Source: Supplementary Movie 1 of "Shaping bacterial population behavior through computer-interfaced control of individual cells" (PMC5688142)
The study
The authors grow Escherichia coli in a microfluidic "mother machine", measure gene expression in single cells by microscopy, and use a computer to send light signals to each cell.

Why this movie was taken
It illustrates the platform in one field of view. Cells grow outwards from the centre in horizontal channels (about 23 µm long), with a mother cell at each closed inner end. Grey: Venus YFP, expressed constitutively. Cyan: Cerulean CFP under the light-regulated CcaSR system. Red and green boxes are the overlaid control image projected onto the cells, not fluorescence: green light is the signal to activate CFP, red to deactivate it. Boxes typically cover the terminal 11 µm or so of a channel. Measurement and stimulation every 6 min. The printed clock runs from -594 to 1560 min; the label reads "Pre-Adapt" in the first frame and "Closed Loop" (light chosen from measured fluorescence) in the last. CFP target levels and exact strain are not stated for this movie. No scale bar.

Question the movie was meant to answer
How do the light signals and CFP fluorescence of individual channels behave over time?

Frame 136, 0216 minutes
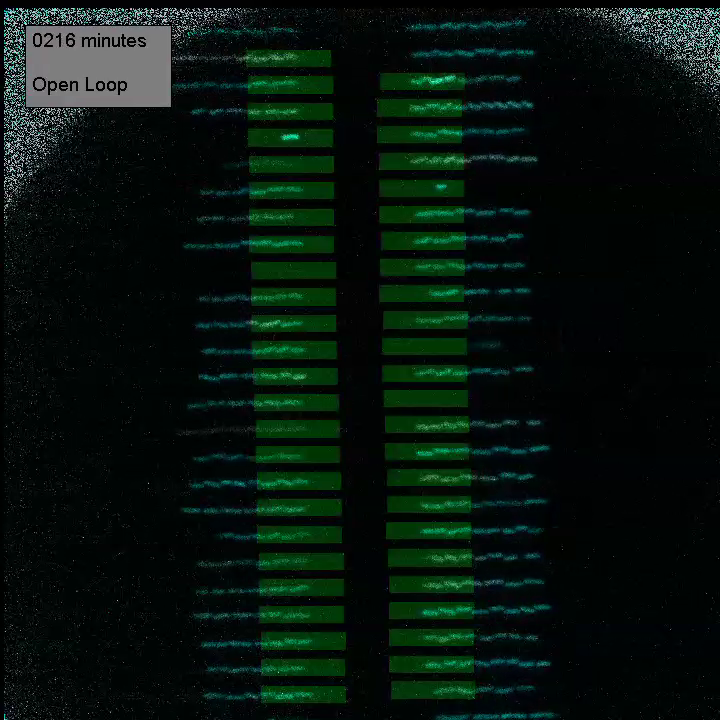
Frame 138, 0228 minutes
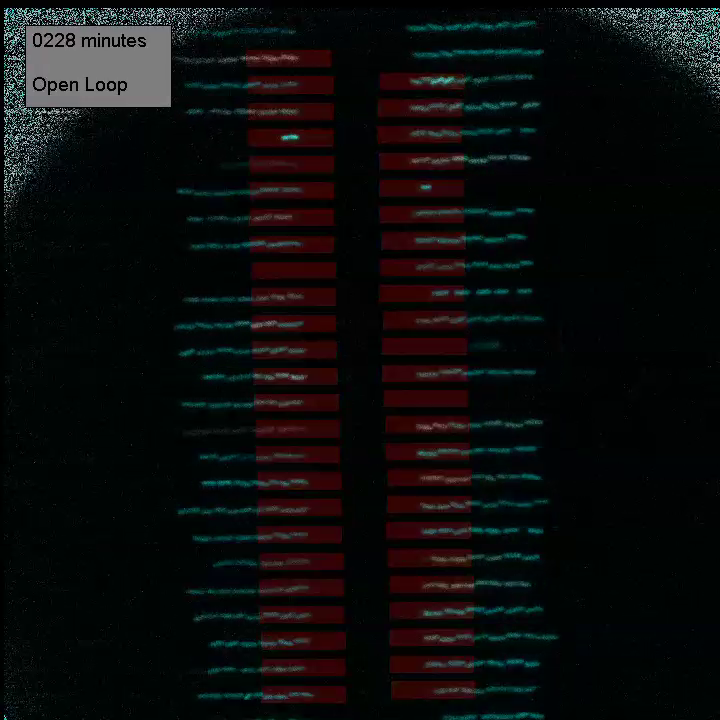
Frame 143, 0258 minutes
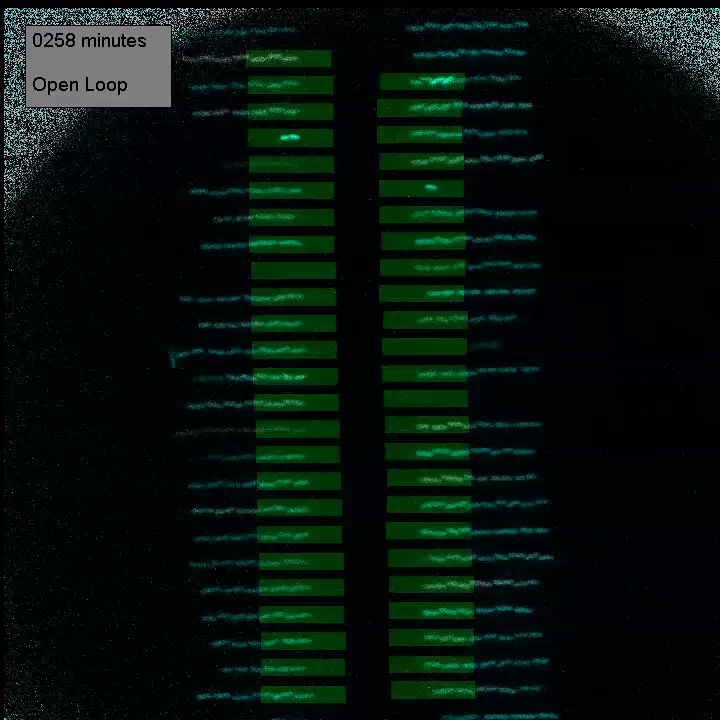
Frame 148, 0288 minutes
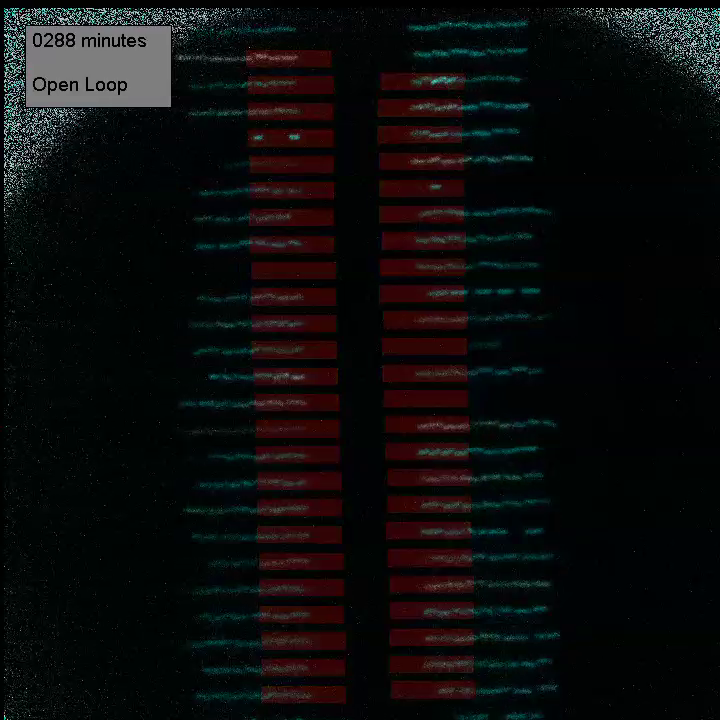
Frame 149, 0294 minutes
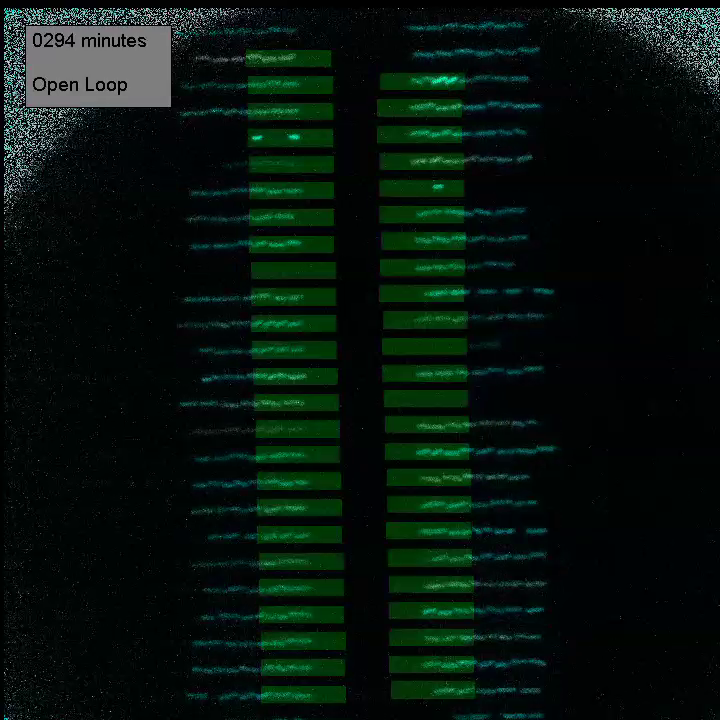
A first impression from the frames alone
Single survivor recovers from very slow growth and refounds a lineage. Seen: after its file fragments, one CFP-rich cell grows slowly, makes small daughters by 276 and 408 minutes, then lengthens about 40% in 36 minutes and divides by 558 and again by 594. The change from slow to fast growth took hours in steady surroundings. Inference: gradual repair or disposal of damage to daughters could cause it; released crowding or nutrient access could too.

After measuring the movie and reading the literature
A near-stalled bacterium recovers and refills its channel
One E. coli cell, left alone in its dead-end channel, grew very slowly for hours and then returned to nearly normal growth and refilled the channel; it was the only one of eleven long-term slow channels in this field to do so, and why it recovered is unknown.

What could not be tested comes first: no reporter here shows damage, SOS, aggregates or plasmids; other movies could not be measured; and the event occurred once.

Most E. coli files in this field double every 36-38 min. The fourth addressed file on the left slows while the light is still red: about 70 min per doubling by frames 61-100, with bright, slow relatives beside the mother. By frame 124 the outer cells have been flushed out and one mother remains.

She is alive. She lengthens with a doubling time near 230 min, divides at 276 min, then nearly stalls at about 500 min. From about 360 min she quickens to 84 min, divides at 408 min, pauses, and then grows 2.5-fold in 66 min. Divisions at about 546 and 594 min follow, with doublings of 51-75 min. Her descendants fill the channel by about frame 222. The track is continuous and the channel otherwise empty, so she was not replaced. The observation is confirmed, though recovery is stepwise and stops short of neighbours' speed at first.

How common is it? Of 48 files, 11 became chronically slow and one recovered. A second automatic flag was a drifting cell that never refilled its channel. Six of the 11 slowed late, so the fair comparison is nearer one in five.

Cause is open. The light pattern did not change, neighbours show no step, and the channel had been empty about 3.5 hours before growth quickened. Light, crowding, nutrients and video artefact fit badly. The strongest ordinary explanation is plasmid burden: plasmids are not selected for in the device and losing pSR43.6 speeds growth. Complete loss at recovery is disfavoured because CFP signal rose from 72 to 95 during fast growth, and growth was not above normal. Yet CFP first fell, relative YFP read low near the display floor, and the lineage later stayed dim under nearly constant green light while reading 25-39 min doublings. Partial loss, then full loss, remains possible. Disposal of damage into daughters is also possible, but growth did not improve directly after either slow-phase division.

The paper reports slow, bright failing cells and in general removes them permanently; its matching figures plot CFP, in Supplementary Fig. 3 for valid cells. I found no recovery reported. The nearest opened paper, PMC8858994, shows damaged single cells regrowing after starvation. What is left as new is one traced recovery in constant flow: a real event, of modest interest, with mechanism unknown.

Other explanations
1. Repair, or disposal of damage into daughters (about 30%): two small divisions (276, 408 min) precede fast growth; but growth did not improve directly after either (n = 2), and the first quickening preceded the second division. Untested.
2. Complete plasmid loss at recovery (about 15%): paper's stated growth gain and low relative YFP fit; continued CFP rise and sub-normal growth do not.
3. Crowding or nutrient relief (about 7%): channel empty yet 230-500 min doublings for hours; full neighbouring files grew at 36-38 min.
4. Light or CFP load (about 3%): slowing began under red, before induction; no light change at recovery.
5. Another cell slid in (<2%): continuous track, empty channel.
6. Focus, video or display artefact (<2%): four divisions and a refilled channel.
Remainder (about 7%): other stress or debris effect.

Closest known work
PMC8858994 (opened, passages) is nearest: single E. coli cells with damage stop, then regrow after a delay, with a model in which division restores one daughter. Same: delayed return to growth of individual cells. Differs: after stationary phase, not in constant rich flow.
PMC6532838 (opened, passages): mother-machine old lineages arrest when damage passes a threshold while new daughters survive; no mother recovery in passages read.
PMC12802146 (opened, passages): aggregates and slow growth in mothers; no such recovery in passages read.
PMC5688142 (source, opened): slow cells and plasmid-loss growth gain.
PMC11269670, PMC5369309 (abstract only): plasmid burden; long growth records.
Left as new: only one traced example of an old-end mother recovering in unstressed flow. Six title/abstract searches found no exact match; weak evidence.

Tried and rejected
Absolute YFP as a plasmid-loss test (falls in all files, near floor). Growth rates from dim files late in the movie taken at face value (low signal). First automatic count in a check (empty channels read as 999), replaced by a check which requires a cell to be present. Automatic flag of a second recovery (R179), rejected as drift. Tracking in Movies 2-4 (segmentation failed, no claim). My earlier phrases 'about ten' slow cells, 'two hours' to recover and 'four hours' of open channel are replaced by measured counts and frames.

